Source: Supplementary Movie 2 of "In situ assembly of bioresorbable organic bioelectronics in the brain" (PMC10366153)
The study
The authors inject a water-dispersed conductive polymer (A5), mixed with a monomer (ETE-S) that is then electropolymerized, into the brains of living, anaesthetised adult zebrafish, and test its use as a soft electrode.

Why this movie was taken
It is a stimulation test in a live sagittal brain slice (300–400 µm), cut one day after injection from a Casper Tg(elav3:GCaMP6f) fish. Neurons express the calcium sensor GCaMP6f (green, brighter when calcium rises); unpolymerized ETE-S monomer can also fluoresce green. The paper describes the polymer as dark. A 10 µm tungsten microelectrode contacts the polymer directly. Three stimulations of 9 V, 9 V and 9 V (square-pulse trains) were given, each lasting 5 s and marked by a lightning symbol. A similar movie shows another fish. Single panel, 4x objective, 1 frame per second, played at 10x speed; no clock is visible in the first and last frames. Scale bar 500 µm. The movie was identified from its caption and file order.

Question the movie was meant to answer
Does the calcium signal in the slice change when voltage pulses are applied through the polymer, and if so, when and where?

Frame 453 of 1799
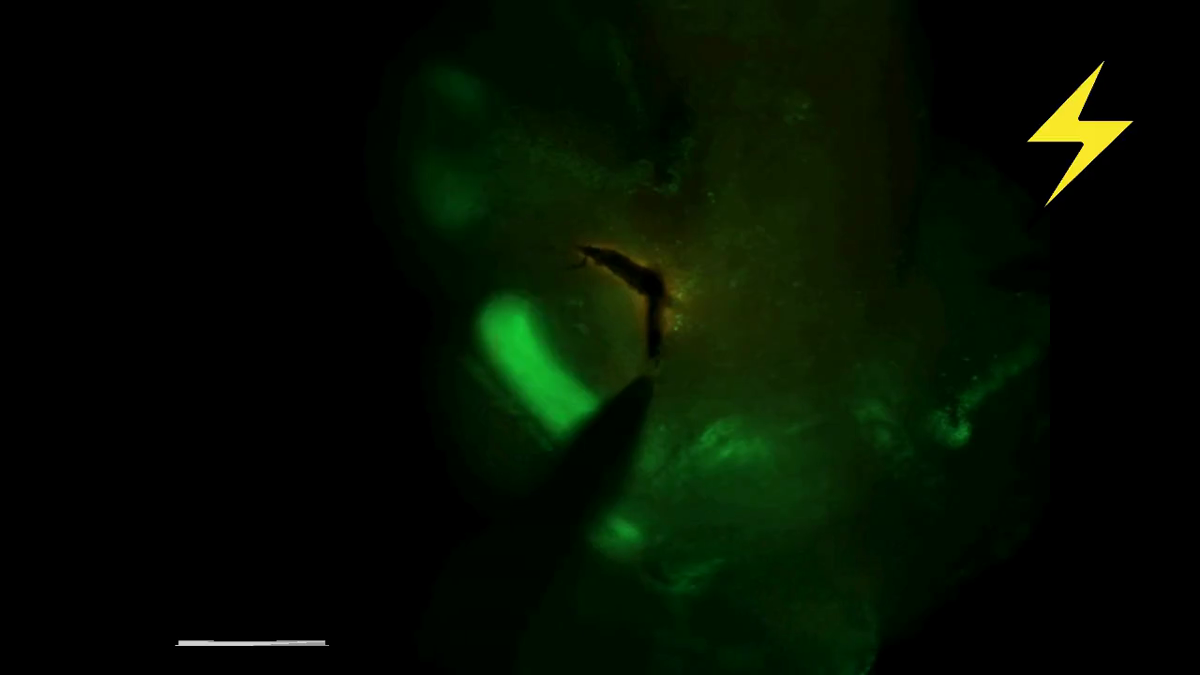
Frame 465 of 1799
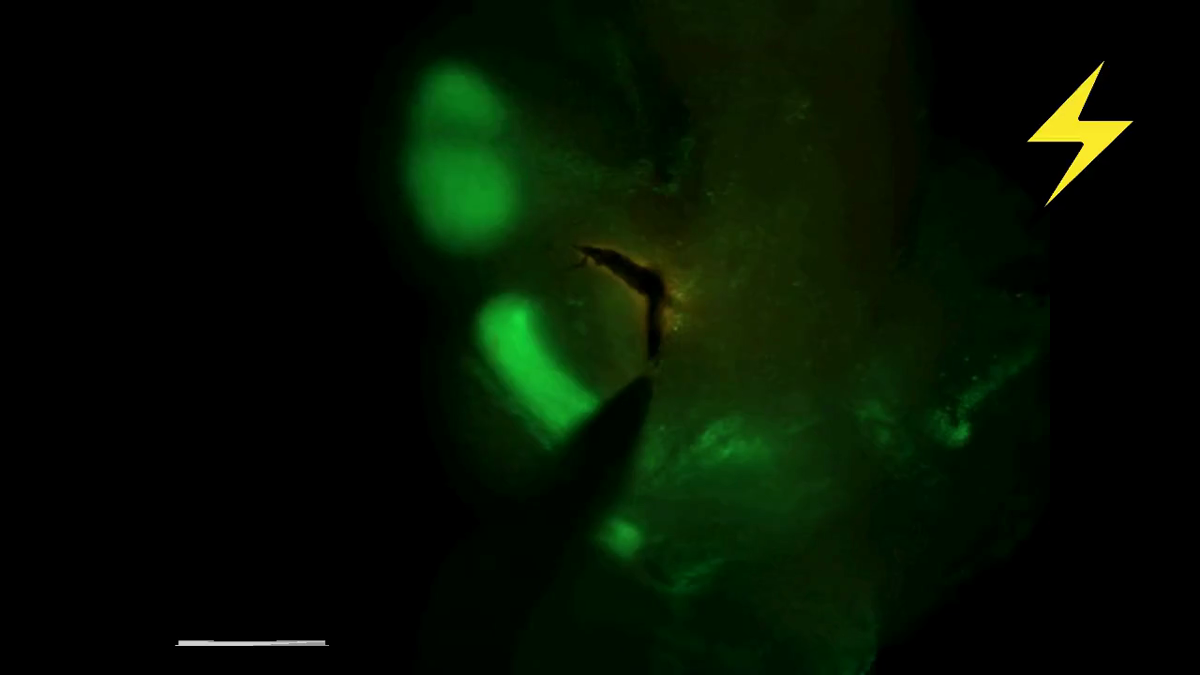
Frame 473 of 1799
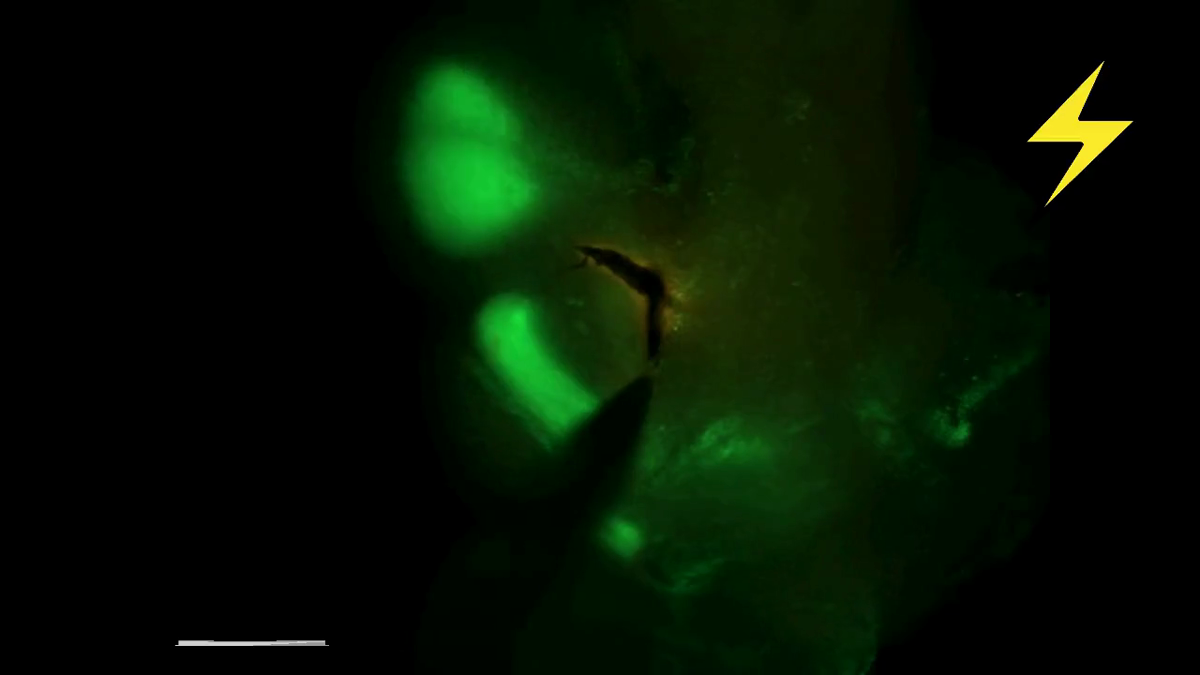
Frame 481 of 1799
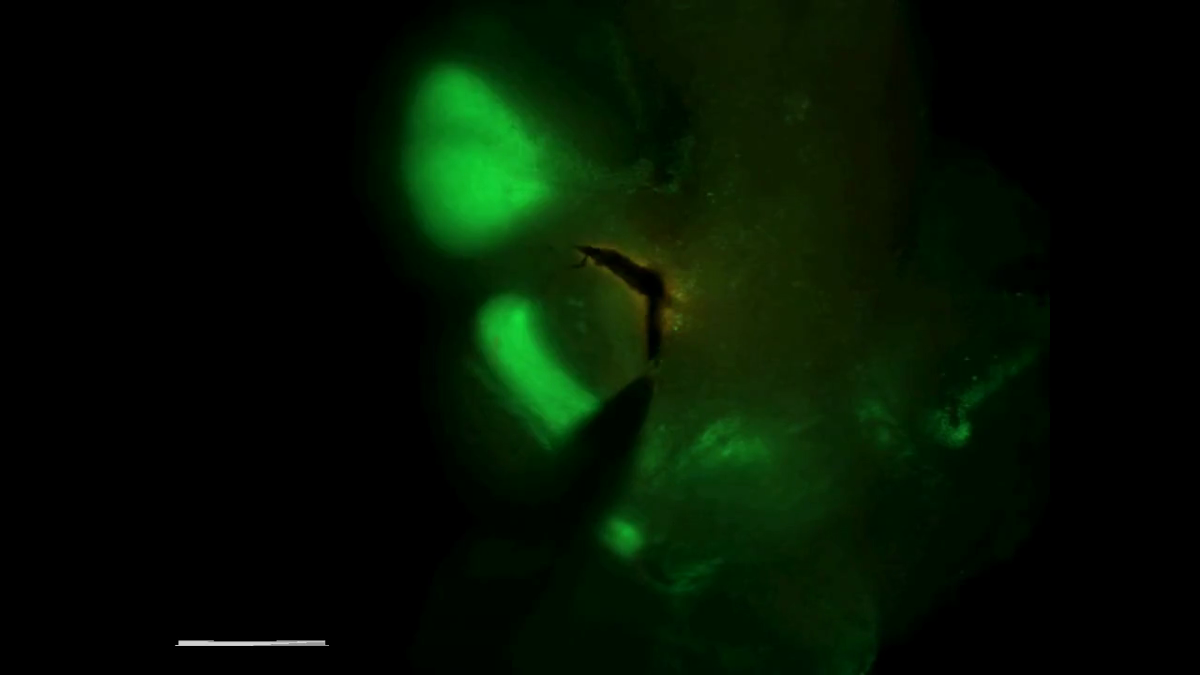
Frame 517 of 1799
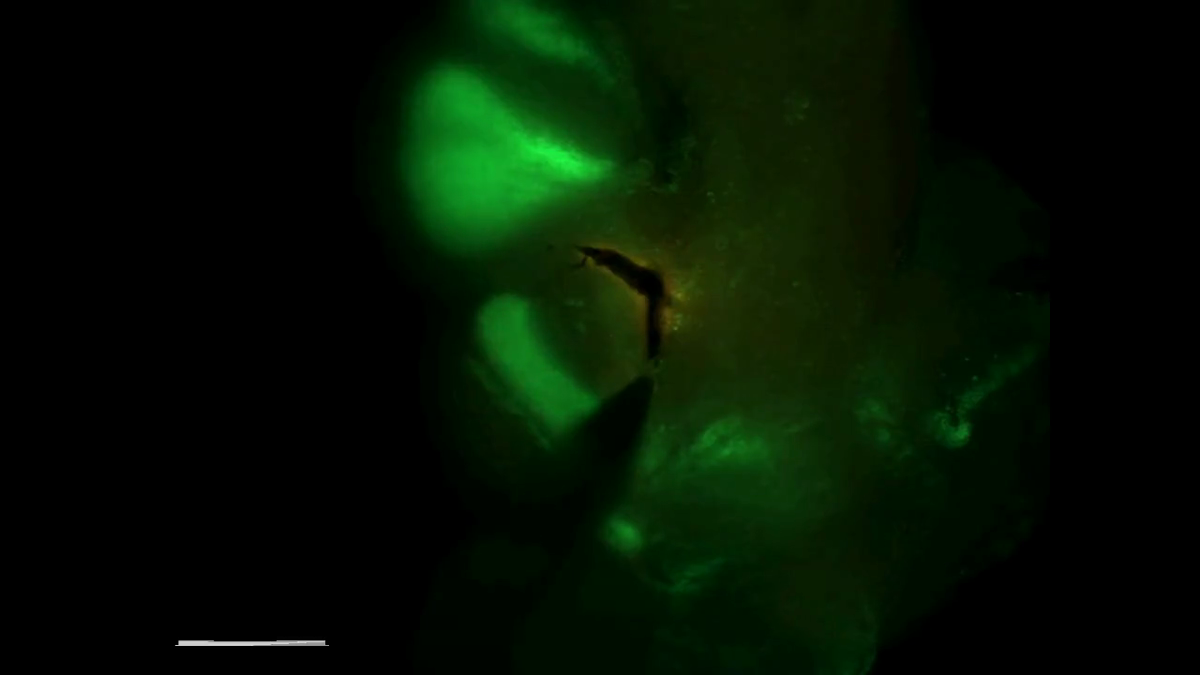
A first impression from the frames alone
Two populations swap responsiveness: the lobe fails on train 2, then recovers as the band fails on train 3. Seen: the same nominal 9 V train drives band plus lobe (453-481), then a strong band with a silent lobe (1089-1127), then a strong lobe with a weak, brief band (1537-1588). The band's strong second response argues against simple contact failure on train 2. The lobe's strong third response argues against general rundown on train 3. Inference: each population may have its own refractory clock of a minute or more, one may inhibit the other, or a shifting current path may select different targets. With only three trains, history and chance cannot be separated.

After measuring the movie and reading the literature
Same pulses light different brain regions each time
In one zebrafish brain slice given three nominally identical pulse trains, a band beside the electrode answered fully on the first and second but only weakly on the third, while a more distant lobe answered on the first, was silent on the second, and answered late and only in part on the third.

What caused this pattern cannot be tested here: there is no current log, no field potential, no drug and no randomised repeat. What can be settled is what happened.

One slice received three trains. A band beside the electrode and a lobe further off brightened; by comparison with Fig. 5h, a different slice, they are probably torus longitudinalis and corpus cerebelli. In 83-um blocks, the band responded in 17 of 17 on train 2 and 0 of 17 on train 3. The lobe and strip above it were silent in 46 of 46 on train 2, and 24 of 46 returned above half of maximum on train 3. Noise cannot explain it: lobe baseline scatter was below 0.3 grey levels against peaks above 100. The third lobe response begins in the same sampled frame as the band, so it is tied to the train.

'Swap' says too much. The electrode side weakened on every train, with a first-second band rise of 128, 63, 23. The lobe's return was partial and in two stages: a small patch, then growth over ten or more seconds. Meanwhile the polymer moved about 13 um and the band up to 40 um while the tip stayed put, so contact change is open, although smooth drift alone does not give on, off, on.

Other movies narrow the claim. Recruited regions changed between trains in 3 of 3 stimulation movies, but this exact pattern appeared in 1 of 3, and the other two changed voltage. A recovery clock of minutes per region fits every block here. Against it as a rule, the S1 band responded in 22 of 22 blocks after 165 s, and 25 S4 blocks failed twice with no earlier response. S4 also gives support: 0 of 10 blocks responded again after 181 s.

My threshold reading also has evidence against it. When each pixel's own maximum is left out, 28% of values here and in S1 are intermediate, against 5% in S4; first-frame rise predicts the peak only moderately. I hold variable recruitment near a local threshold at about 50%, and private clocks of any form at about 20%.

The paper reports fading extent and slower onset on repeats, which covers the band. It does not describe a region skipping a train and returning, and Fig. 5 shows other slices. What remains is a description of one slice with two regions and three trains: a useful caution that an identical voltage setting need not recruit the same region, and not evidence for a new circuit rule.

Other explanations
1. Private recovery clock of minutes per region. For: fits this slice without exception (band 17/17 full after 210 s, 0/17 after 150 s; lobe and strip 0/46 after 210 s, 24/46 about 360 s after T1). S1 lobe: 20 of 37 blocks full on T2 fell below half 165 s later; S4: 0/10 blocks full on T1 responded again after 181 s. Against: S1 band 22/22 full after 195 s and 22/22 after 165 s; S1 lobe 17 of 37 full again after 165 s; S4 9/9 full again after 179 s, though their T2 response came late (after the bolt); S4 25 blocks failed T1 and T2 with no earlier response in the movie, so a clock started within the movie cannot explain those. S3 band areas re-fire every 9-31 s early on, weaker and in raised excitability. Any clock would have to differ between slices. Likelihood about 0.2.
2. Current path or contact shift alone. For: measured one-way drift past a 10 um tip. Against: lobe goes on, off, on; S1 band shifts 3-5 px yet responds every time (most of that slice moved with it). Likelihood about 0.15; probable contributor.
3. One region inhibits the other. Against: co-active on T1 here and on T2 and T3 in S1; both start together on T3. Timing on T3, band fading before the lobe's main growth, does not exclude a weak form. Likelihood about 0.05.
4. Spontaneous lobe event by chance. Against: lobe starts in the same sampled frame as band and spot after about 280 quiet seconds. The late growth could be partly spontaneous. About 0.05.
5. Imaging artefact. Against: opposite changes in neighbouring regions in the same frames. About 0.02.

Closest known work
Nearest: PMC10366153 (source, opened). Same: fading extent and slower onset with repeats, in general terms. Left as new: the region-by-train description in one slice (lobe 46/46 blocks silent on T2, 24/46 back on T3; band 17/17 then 0/17).
PMC6424556 (opened, passages): larval GCaMP with PTZ; large, long calcium events with an order of regional recruitment. Differs: drug-evoked, larval, generalized, no repeated trains.
PMC9410770 (opened, passages): model of spreading depolarization, quoted 1.7-9.2 mm/min, 1.2-2.1 mm/min in its perfused 200-400 um slices. Here median spread about 1.1-1.6 mm/min with wide scatter; no depolarization measured.
PMC5993812 (opened, passages): rodent slice spreading depression with 15 min recovery between episodes; no regional alternation.
PMC7082427 (opened, passages): torus longitudinalis anatomy; cerebellar input unconfirmed.
PMC11310494 (abstract only): injectable cardiac stimulator; different tissue.

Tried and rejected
- My earlier statement that most pixels are near full or near zero in all movies: withdrawn. It counted each pixel's own maximum. Corrected, the clean split holds in S4 only.
- Lobe on T3 starting before stimulation: rejected; all regions precede the bolt by one frame on 3 of 3 trains.
- One fixed recovery time for all slices: rejected by S1 and S4 counts.
- Uniform rundown as sole cause: rejected by the lobe on T2/T3.
- Obligatory mutual exclusion: rejected by co-activity on T1 here and T2, T3 in S1.
- Zero lobe drift by phase correlation and 1-D profiles that hit their 12 px limit: not relied on; template matching used, itself failing for the lobe at 640, 1700 and 1790 while it was bright.
- A check stopped on a script error; rerun complete as a check.
- Spreading depolarization: neither shown nor excluded.

